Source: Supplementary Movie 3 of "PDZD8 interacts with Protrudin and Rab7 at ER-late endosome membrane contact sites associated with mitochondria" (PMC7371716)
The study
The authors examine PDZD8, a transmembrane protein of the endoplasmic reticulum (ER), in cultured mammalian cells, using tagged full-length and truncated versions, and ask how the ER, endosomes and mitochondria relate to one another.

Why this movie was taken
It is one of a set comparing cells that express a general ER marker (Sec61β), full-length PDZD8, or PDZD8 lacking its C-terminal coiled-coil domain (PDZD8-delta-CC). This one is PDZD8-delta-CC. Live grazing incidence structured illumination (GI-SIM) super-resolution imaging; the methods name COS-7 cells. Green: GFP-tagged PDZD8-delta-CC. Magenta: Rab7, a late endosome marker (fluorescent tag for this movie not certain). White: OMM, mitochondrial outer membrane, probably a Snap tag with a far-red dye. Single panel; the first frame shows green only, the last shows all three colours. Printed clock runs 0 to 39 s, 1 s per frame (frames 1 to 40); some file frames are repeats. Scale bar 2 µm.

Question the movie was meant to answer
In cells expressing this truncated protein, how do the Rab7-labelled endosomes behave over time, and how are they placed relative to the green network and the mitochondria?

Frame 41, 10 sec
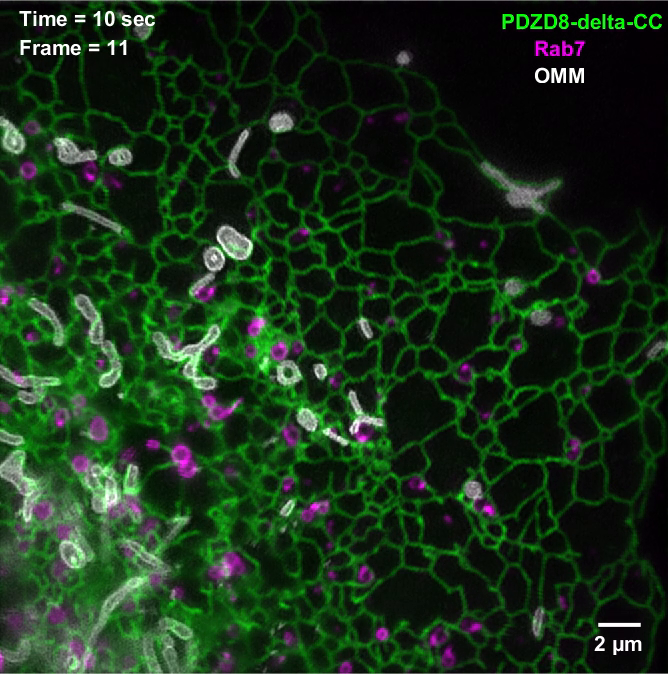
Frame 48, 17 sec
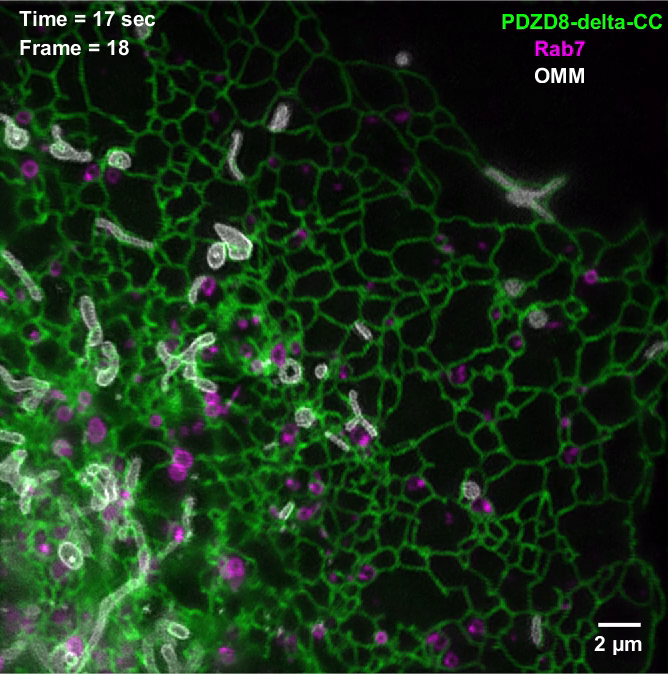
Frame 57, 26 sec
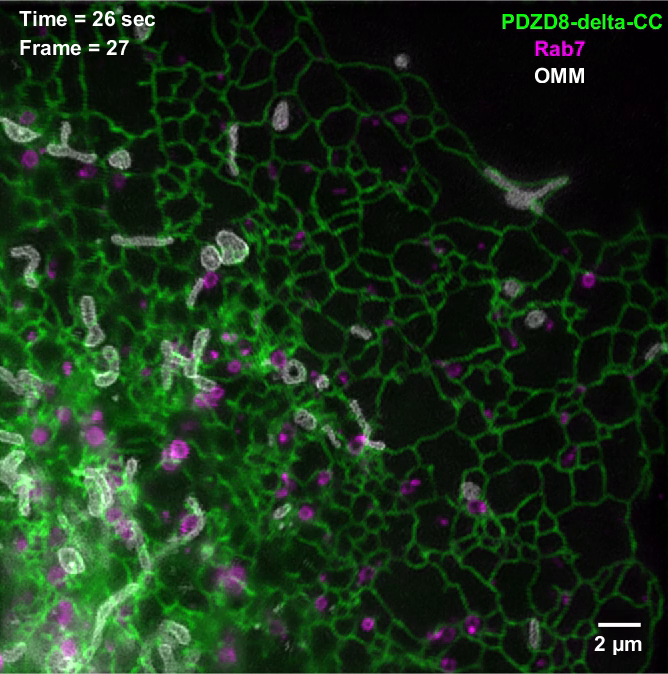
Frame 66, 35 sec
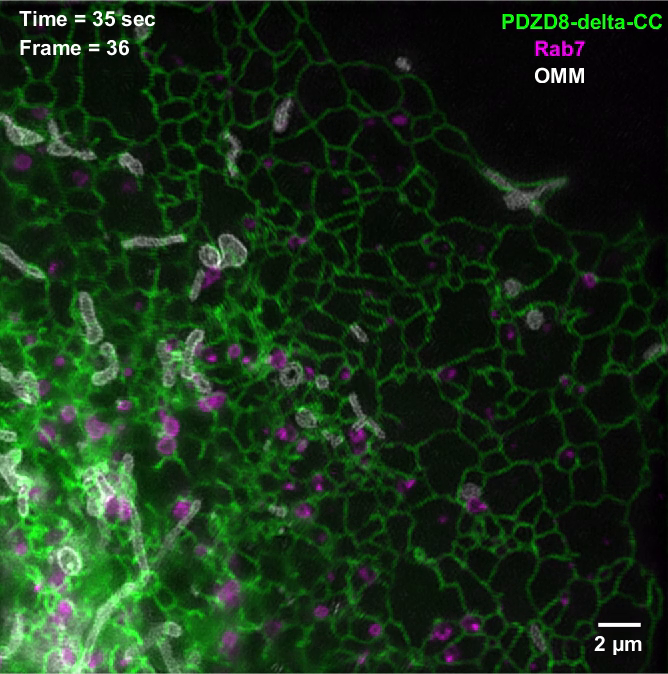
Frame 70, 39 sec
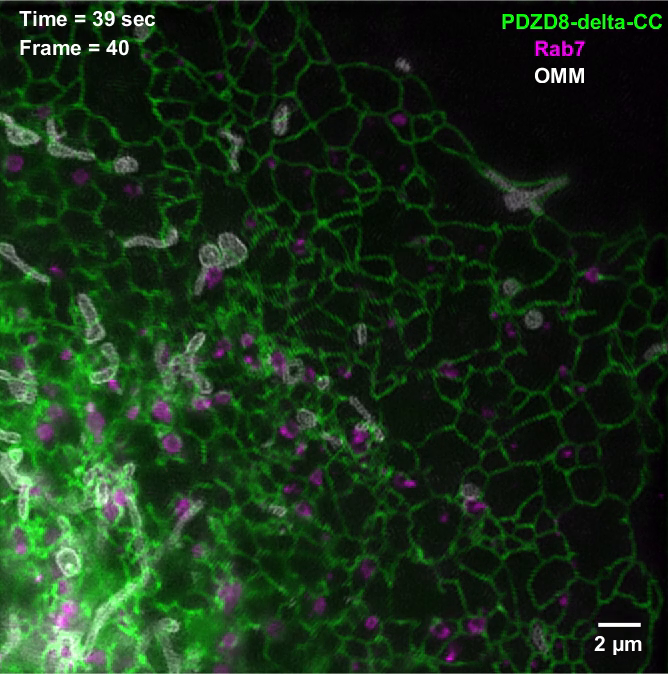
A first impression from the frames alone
Mitochondria assemble a stable three-way junction at about 10-13 s, with a Rab7 endosome at the meeting point. Seen: up to about 9-10 s the three mitochondrial segments look separate or hazy. By 11-13 s their outlines join into one Y-shaped network that persists to 39 s while its arms swing. A Rab7 body lies at or beside the meeting point at about 7-13 s. The notes follow this branch but do not describe how its junction forms. Inference: this could be tip-to-side mitochondrial fusion, perhaps at a site marked by ER and a late endosome. The main alternative is that an existing junction moved into the illuminated depth, because the parts are blurred beforehand.

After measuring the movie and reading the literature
Mitochondrial Y was present from the start
Three mitochondrial arms that seem to join into a Y at 10-13 seconds were already laid out as a Y in the first frame, became blurred for a few seconds, and later show the same weak spot between two of the arms, so this one event does not show fusion or a role for the nearby endosome.

Fusion cannot be tested in this movie: it has no marker of mixing between mitochondria and no focal series. What can be tested is whether a new junction appears at 10-13 s, in this one event in one cell. The evidence is against it.

Mitochondrial branches usually form when one tubule's tip fuses with another's side. The first reader saw three separate arms join into a Y with a Rab7 late endosome at the meeting point. The appearance is partly there: the meeting area is blurred at about 1-9 s, the outlines sharpen and touch at 10-14 s, and the Y lasts to 39 s.

The 'before' state fails. The movie adds colours one at a time at 0 s, so mitochondria can be isolated by subtraction. The Y is already present. The brightness dip between lower and upper tubules is 0.63, and 0.73 for the free branch; a continuous tubule gives 0.87 and two separate pairs 0.28 and below zero. At 0 s the arms are therefore touching or joined, with a weak point.

The 'after' state is not clearly fused. In the composite the lower-to-upper ratio goes 0.62, 0.75, 0.59 for 0-9, 10-19 and 20-39 s. The dimmest point sits at the node in 9/10, 0/10 and 18/20 frames. The middle period is a real change and speaks for parting and re-touching, or brief joining; but the weak point returns. Separate mitochondria in the same haze score 0.53-0.55, so this measure cannot settle it. I also tested whether the node simply came back into focus at 10 s: sharpness was 0.066 before and 0.070 after, so depth movement is not supported.

The endosome is at the node in 12/12 frames at 4-15 s, but 40-53% of random mitochondrial windows are as close, and at a stricter threshold it is 4/12 frames against 34%. It later leaves while the Y remains.

Elsewhere, mitochondria in Movies 2 and 4 touch at tips and sides with a visible boundary. That was sampled, not counted.

I favour an existing contact or junction that was obscured (about 55%), then parting and re-touching (30%), then fusion (12%). The cause of the haze is untested. The passages and figures I opened do not discuss this junction. The nearest opened paper, PMC9725753, already describes tip-to-middle fusion at ER nodes, and PMC3486901 warns of false branch points from overlay. Nothing new is shown.

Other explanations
1. Arms part slightly and touch again without fusion (about 30%). FOR: rounded lower tip at 4-8 s; ratio rises at 10-19 s, then falls to 0.59; Movies 2 and 4 show touching with a visible boundary. AGAINST: the Y holds through about 25 s of arm swinging.
2. Fusion at 10-13 s, any cause (about 12%, including rival 3). FOR: outlines join; ratio 0.75; dim point leaves the node 10/10 frames. AGAINST: Y at 0 s; dim point back in 18/20 late frames; no mixing test.
3. Fusion at a Rab7-marked site (about 3%). FOR: endosome at node 4-15 s. AGAINST: about half of random mitochondrial windows are as close at two thresholds, a third at the third; one endosome; it leaves.
4. Mere overlay, display or file effect (about 3%). FOR: composite mixes colours. AGAINST: 0 s OMM-only image; steady frame differences.

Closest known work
Nearest opened: PMC9725753 (passages): 63 of 85 control fusions were tip-to-middle, at ER-associated nodes shared with fission. Same: geometry. Differs: scored with Mfn1 and a photoactivatable label; no endosome in passages read.
PMC3486901 (passages): three-way nodes come from tip-to-side fusion; overlaid organelles give false branch points. Same: geometry and pitfall.
PMC8429648 (passages): ER-lysosome-mitochondrion contacts at division; ORP1L loss did not change fusion rate. Differs: division.
PMC10052876 (passages): SLC25A46 at tips, branches and fusion/fission sites. Differs: no Rab7.
PMC9437119 (abstract only): mitochondrial Mid51/Fis1 drives lysosome-lysosome untethering.
PMC7371716 (source, passages).
Left as new: nothing shown. Only an untested idea, a late endosome at a re-forming mitochondrial contact.

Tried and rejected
Composite path ratio as a fusion test: rejected, separate mitochondria in haze score 0.53-0.55. Return to focus at 10 s: not supported by local sharpness, so I withdrew depth movement as the leading cause. Kymograph along the lower tubule: not decisive. Rab7 enrichment: not supported at three thresholds; the endosome is weak, with only 4/12 frames detected at the highest. Separate-pair control at 20-39 s: unusable (SD 1.72). ER enrichment at the node: not measured, since green is dense there.

